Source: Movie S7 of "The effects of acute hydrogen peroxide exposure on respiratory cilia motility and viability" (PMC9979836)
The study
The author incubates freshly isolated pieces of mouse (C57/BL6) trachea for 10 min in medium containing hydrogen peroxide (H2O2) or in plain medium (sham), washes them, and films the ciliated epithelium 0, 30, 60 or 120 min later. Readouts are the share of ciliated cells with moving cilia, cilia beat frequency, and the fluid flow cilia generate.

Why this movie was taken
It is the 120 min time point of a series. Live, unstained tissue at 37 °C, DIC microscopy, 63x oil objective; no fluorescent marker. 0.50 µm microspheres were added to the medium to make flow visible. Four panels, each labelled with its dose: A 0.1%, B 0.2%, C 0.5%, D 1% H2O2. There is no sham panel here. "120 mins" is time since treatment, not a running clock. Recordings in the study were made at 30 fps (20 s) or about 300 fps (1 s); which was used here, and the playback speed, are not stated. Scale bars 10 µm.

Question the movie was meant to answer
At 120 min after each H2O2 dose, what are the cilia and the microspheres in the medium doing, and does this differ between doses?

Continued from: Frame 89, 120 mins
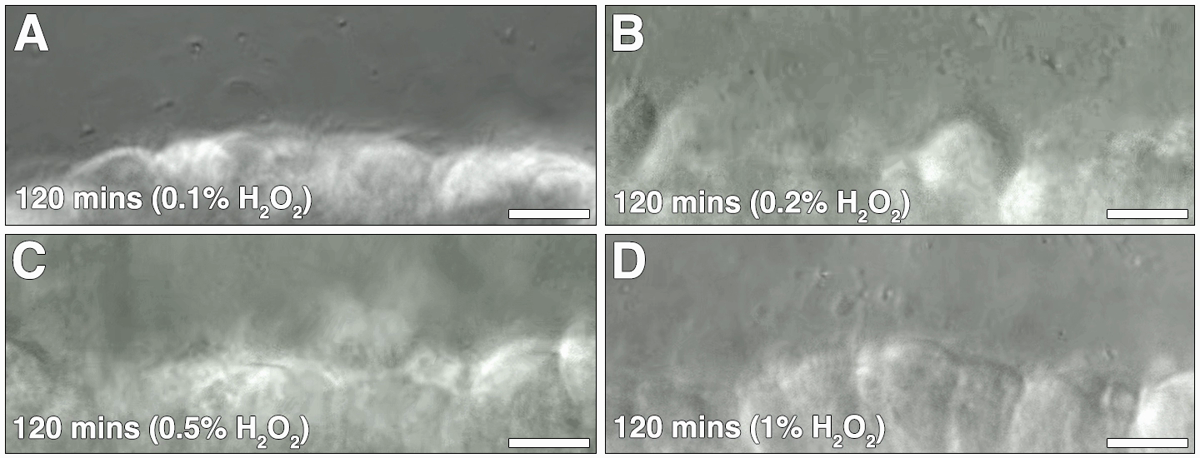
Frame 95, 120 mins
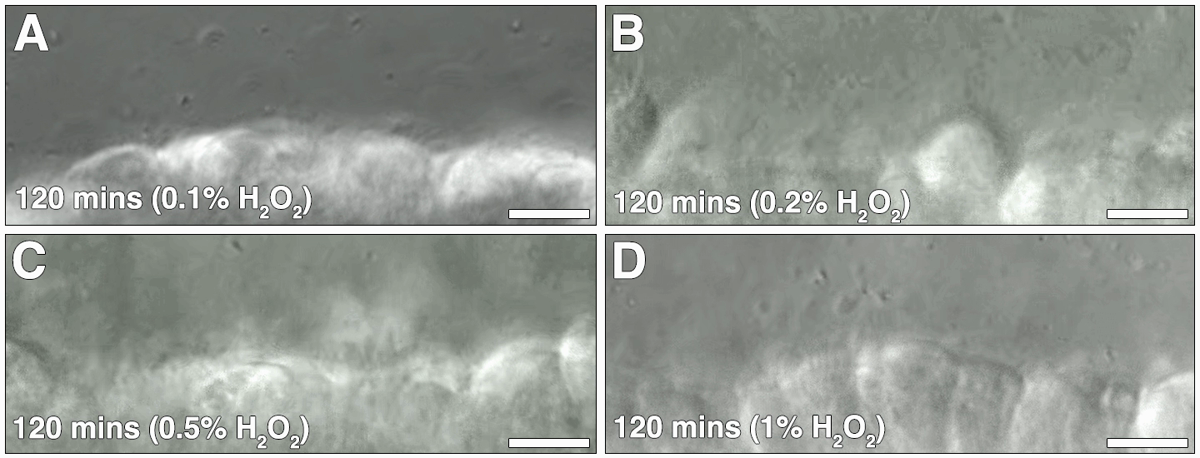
At 0.5% H2O2, cilia go on moving while failing to produce a directed stream. A bead comes into focus above the haze and sinks about 2 µm toward the epithelium with almost no sideways movement, whereas propulsion should carry it along the surface. The descent could be settling, weak local stirring or Brownian motion. Meanwhile the fold alternates between rounded and ragged, and upright strands stand out again beneath the haze over fixed cells. Weak or poorly coordinated strokes, or loading by mucus, could explain movement without transport.

At 0.1%, beads both high above the dome and nearer the surface advance 2-3 µm in the earlier direction, and cilia keep shifting, so the slow stream persists. At 0.2%, the loosened clump continues downstream as a curved, strand-like piece, and the darker material beyond the intact bulging cell also shifts that way, so one-way transport continues. At 1%, beads shuffle or change focus without a shared direction over a quiet fringe.

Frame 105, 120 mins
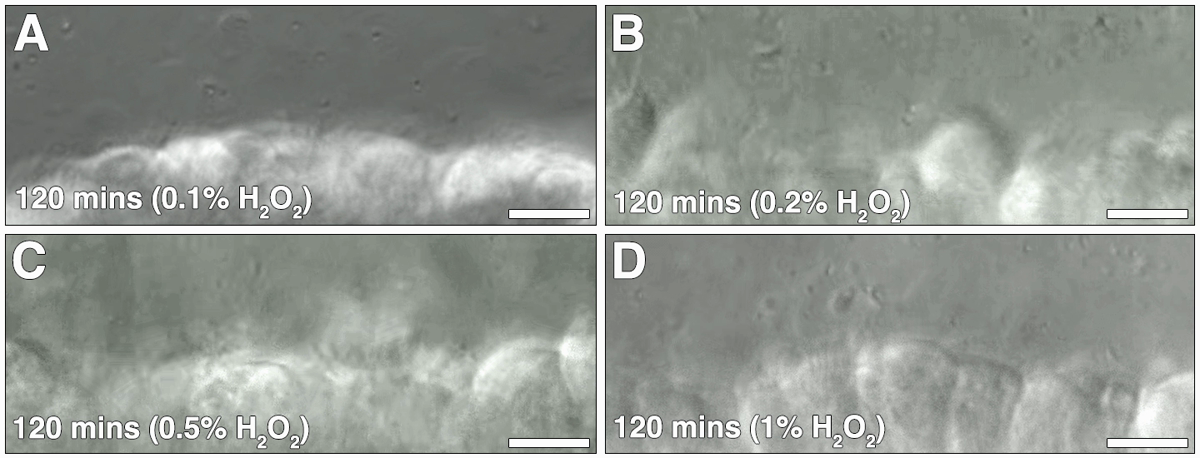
At 0.5% H2O2, the cilia beneath the haze very probably still move, but they leave the load above them in place. The upright strands form a comb and shift their spacing. They then merge into a blurred, arched band under the haze and finish as a fine, ragged fringe, while the neighbouring domed cell stays fixed. Bending through the focal plane would explain this. The haze becomes streaked but makes no net advance. If it is mucus, the tips may be deforming it without enough force or coordination to push it along.

At 0.1%, beads above the dome advance about 2.5-3.5 µm in the earlier direction, consistent with continued slow transport. At 0.2%, the bulging cell stays whole and the stream runs on past it: toward the end a new clump moves in from upstream while sinking, a speck crosses close above the crown by several micrometres, and a bead beyond the cell moves on and rises. At 1%, the bead cluster regroups and changes focus over the same quiet cells, with no shared direction.

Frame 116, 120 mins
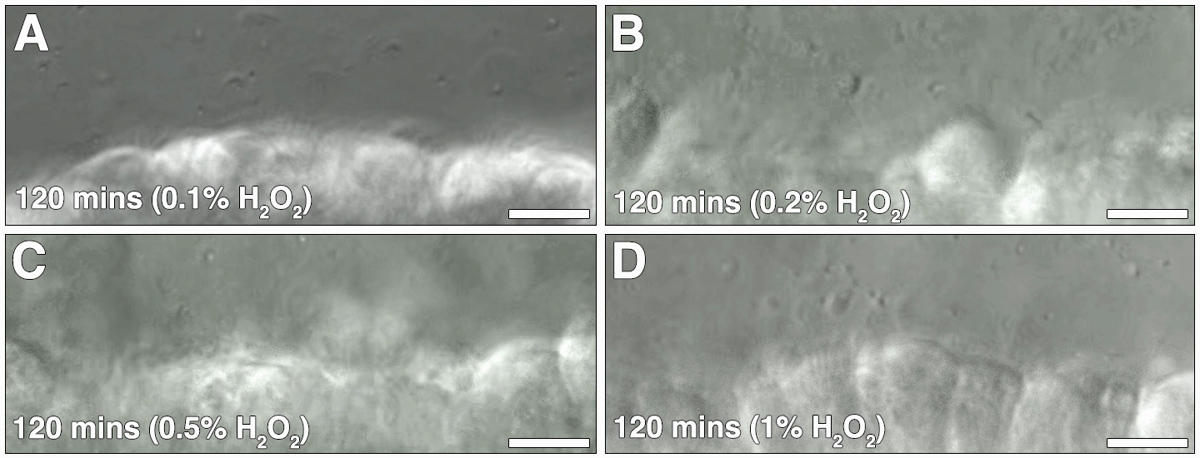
At 0.2% H2O2, the epithelium is probably still drawing fluid along and down toward its surface, since the cleanest load so far travels that way. A compact clump, probably beads bound in mucus or debris, advances about 10 µm toward the bulging cell and sinks about 4 µm, without reversing. An earlier strand made a similar approach, so this path recurs, which suits cilia pulling in medium upstream of the bulge. Passive flow meeting a bump should instead rise on the approach, and settling alone would not bring it forward. Hair-like lines briefly show on the intact cell's crown, but no stroke is resolved.

At 0.1%, two beads followed above the dome each move about 3 µm in the established direction, so transport there is slower than at 0.2% in this interval.

At 0.5%, the comb beneath the haze flattens, turns ragged and then blurs. The haze develops two lobes and passing dark specks but does not advance, so stirring without propulsion still fits. At 1%, the beads keep shuffling locally above a quiet fringe.

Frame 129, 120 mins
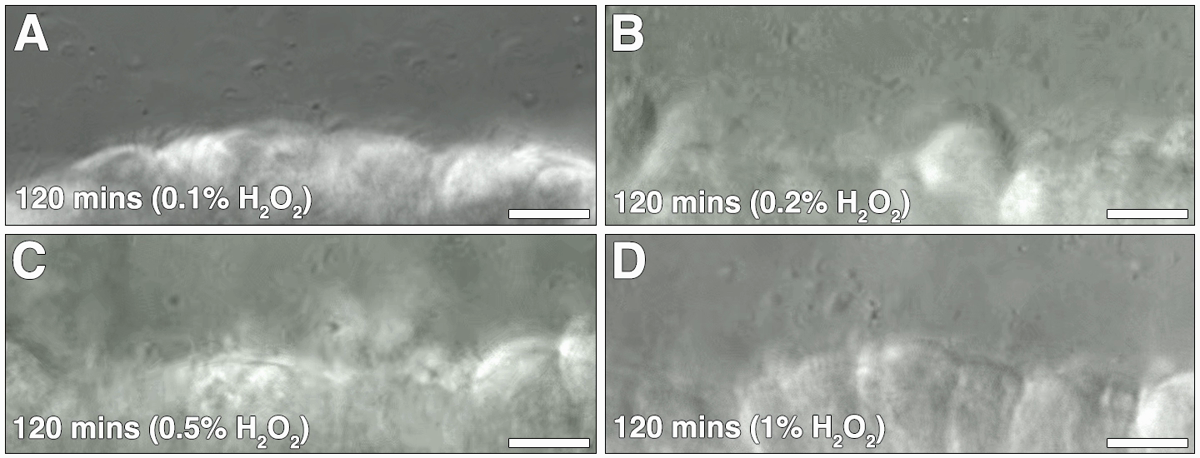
At 0.2% H2O2, the epithelium now delivers the compact clump to the bulging cell and over it, completing the approach I described last time. The clump travels about 10 µm downstream while sinking about 5 µm and reaches the upstream shoulder. It then climbs the crown and within two frames smears into a dark crescent on the downstream side, roughly 8 µm further on, while the cell stays whole. It therefore crosses the crown several times faster than it approached. Speeding up close to the surface fits cilia-driven flow and not uniform mounting drift, although squeezing over a bump could add to it, and no stroke is resolved.

At 0.5%, a dark speck, probably a bead, comes into focus inside the haze and then shifts less than about 1 µm, so the haze may be mucus holding it. Beneath, the comb again stands out briefly and dissolves, so the cilia move without transporting the load.

At 0.1%, a bead above the shifting fringe creeps about 2-3 µm in the usual direction. At 1%, beads still only jiggle over quiet cells.

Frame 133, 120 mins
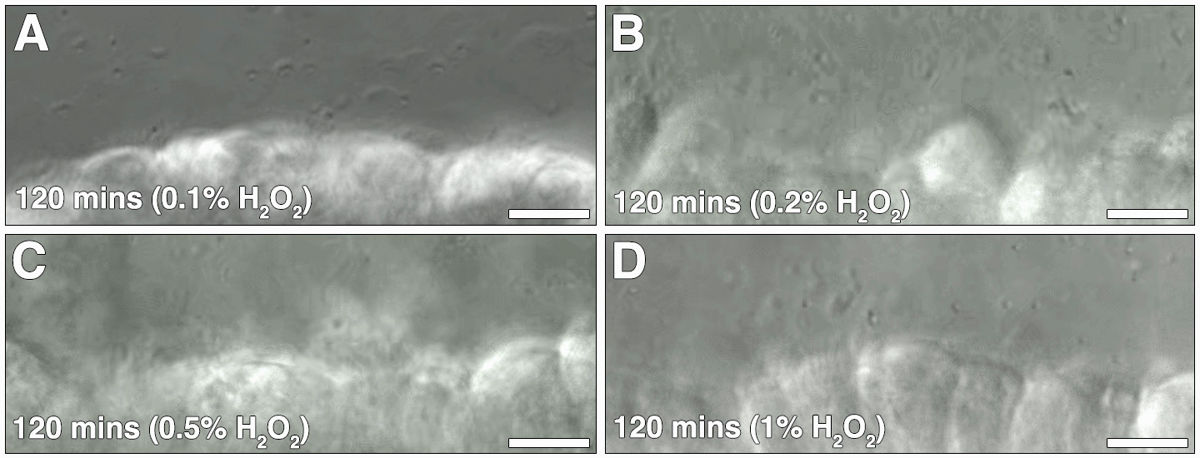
At 0.2% H2O2, flow sweeps the load off the bulging cell, then carries it on more slowly beyond. The dark crescent peels from the downstream flank, still touching it in the next frame, and a textured clump stands about 5 µm further on soon after. After that it slows to about 1 µm per frame or less, rising slightly, while the cell stays whole. The clump can be followed off the flank, which confirms that the crescent was the arriving load. Fast movement beside the cell and slow movement away from it suits propulsion near the surface better than uniform drift; fluid squeezing round the bulge could also contribute.

At 0.5%, the bead inside the haze shifts roughly 1-2 µm and comes partly back, as expected if loose mucus tethers it, though Brownian motion is possible. The fringe beside it passes from rounded tufts to a ragged, blurred band over fixed cells, so movement without net transport still fits. At 0.1%, beads continue the same way by somewhat under 1 µm; at 1%, fringe and beads stay essentially in place.

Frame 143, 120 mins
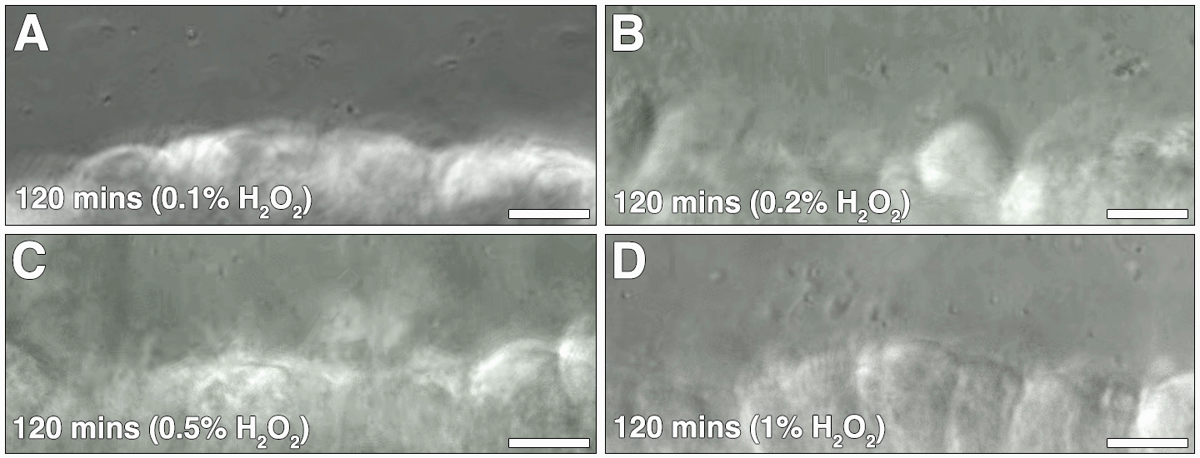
At 0.2% H2O2, the epithelium's flow continues to carry the clump away from the bulging cell, now obliquely up into the medium. The clump stays recognisable throughout, advancing about 8 µm downstream and rising about 5 µm without reversing. Its largest steps come first, when it stretches into a slanted strand, as a loose aggregate might while turning or being sheared; it then recompacts and moves more slowly. It never regains the speed it had against the cell, so the contrast between fast movement at the surface and slow movement away from it holds, and argues against drift. The rising path could be fluid thrown up by cilia near the bulge or deflected by neighbouring cells, and the bulging cell stays whole.

At 0.5%, the bead inside the haze is lost from view while the haze changes lobes in place, so tethering can no longer be tested. The ragged fringe still changes over fixed cells. At 0.1%, cilia slant up and flatten again, and beads advance together by about 2 µm. At 1%, most of the bead cluster stays nearly in place over a quiet fringe.

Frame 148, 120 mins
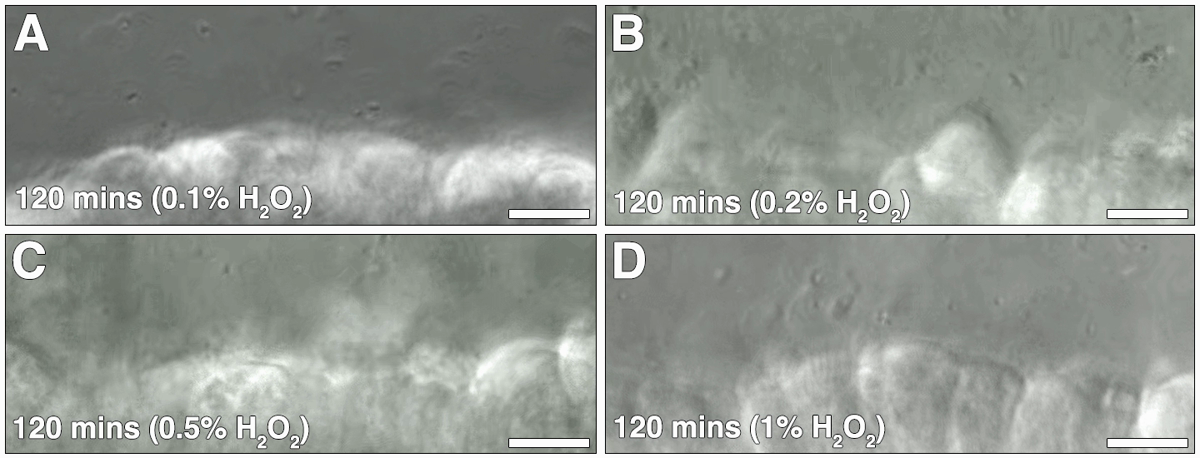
At 0.2% H2O2, the epithelium probably sends another load over the bulging cell, extending the one-way stream. Small dark specks gather at the crown, then a dark cap shifts about 4-5 µm onto the downstream shoulder, making the cell look peaked while its base stays fixed. That is more likely beads or debris sliding across, perhaps with cilia flattened beneath, than the cell changing shape. Above it, a bead advances about 3 µm downstream, and the departing clump moves about 3 µm while still rising. Material at the crown again moves faster than material above it, as expected of flow driven at the surface, though no stroke is resolved.

At 0.5%, the fold's fringe sharpens and blurs almost from one moment to the next over fixed cells, which suits cilia beating faster than I can follow. The haze does not advance, so propulsion is still lacking. At 0.1%, cilia keep shifting and beads advance 1-2 µm together; at 1%, fringe and beads remain nearly still.

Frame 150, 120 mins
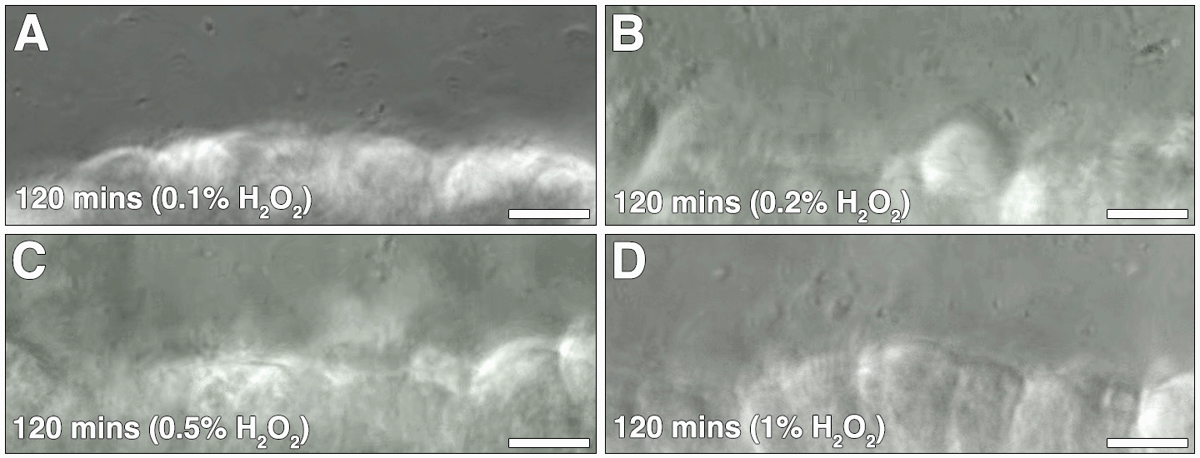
At 0.2% H2O2, the bulging cell comes through the second load unchanged, which supports my reading that its peaked look was material riding over the surface. The dark cap leaves the crown, only shading stays on the downstream flank, and the rounded outline returns over a fixed base. Beyond it, the leading bead advances about 2 µm downstream in even steps, while the departing clump rises about 1 µm with little forward progress. The stream therefore continues close to the cell and slackens or turns upward further out, which uniform drift would not do.

At 0.1%, several widely spaced beads can be matched and nearly all shift up to about 0.6 µm the same way, as shared flow would carry them. At 0.5%, specks sharpen above the haze but hold position within about 1 µm, while the fold beneath goes from ragged to rounded, so fringe movement again comes without transport. At 1%, beads only jiggle or change focus over a quiet fringe.

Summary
Multiciliated tracheal cells use ATP-powered dynein to bend their cilia, and coordinated strokes carry fluid, mucus and particles along the epithelium. Every frame is labelled 120 min after exposure, so I can give only order within the clip; nothing changes steadily during it.

At 0.1%, the fringe changed posture over still cells throughout, and beads moved one way throughout at about 0.2-0.3 µm per frame, the clearest advancing 7-10 µm about halfway through. At 0.2%, fluid moved one way too, sinking before a bulging but intact cell and rising beyond it, fastest close to the surface; it carried a curved piece and a strand early on, then a clump and another load later. At 0.5%, the fringe over a broad dome, beneath a patch of haze and on a neighbouring fold changed from frame to frame at least as strongly as at 0.1%, yet the medium made no sustained advance. At 1%, cells kept their outlines and a faint fringe, but the fringe was as still as the cell bodies and beads only diffused.

The tissue therefore passes from moving fluid, through movement without transport, to stillness. I resolved no complete stroke.

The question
The movie answers this well for these four fields. Cilia very probably drive flow at 0.1% and 0.2%; at 0.5% they very probably beat without visible net transport; at 1% I saw neither beating nor flow. Uniform drift cannot explain the bent, surface-fast stream at 0.2%, and passive flow over a bump should rise on the approach rather than sink. The author's matching sham movie at 120 min shows a fringe changing about as strongly as at 0.1% and beads moving roughly 0.9 µm per frame, so flow at the lowest doses may be below normal, if both play at the same rate. The 60 min movie shows the same ordering of flow across doses. With one field per dose and unknown timing, the movie cannot give beat frequency, the share of active cells or a causal dose effect. Mouse tracheal cilia normally beat at about 20 Hz (PMC12566158), too fast to count if these frames came from a 30 fps recording.

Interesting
First, at 0.5% ciliary movement is uncoupled from propulsion. In human and ferret airways, transport is nearly half as fast again where cilia beat in metachronal waves (PMC11444503), so lost coordination could contribute, as could too few active cilia or mucus loading. The base of the haze shakes with the tufts while its upper part stays put, which suits loading. I am fairly sure of the movement and unsure of the cause. High-speed imaging with bead tracking, before and after mucus is stained and gently removed, would separate these.

Second, at 0.2% loads sank toward the bulging cell, raced over it, then rose and slowed beyond it. An active patch of cilia near the bulge, perhaps just upstream where the surface flickers most, would draw fluid in and throw it out. The bulge itself could reflect injury, extrusion or dissection. I am fairly sure of the path but not of its source. Three-dimensional flow mapping, a viability dye and sham tissue would test this.

Third, at 1% a ciliary fringe remained although it was still, so failure may come from stalled motors or lost ATP rather than wholesale shedding. My confidence is moderate for retention and low for mechanism. A viability dye and ATP assay would help, and ATP with a cAMP analogue restarts demembranated mouse tracheal cilia (PMC11312401), so the same treatment would show whether these axonemes can still beat.

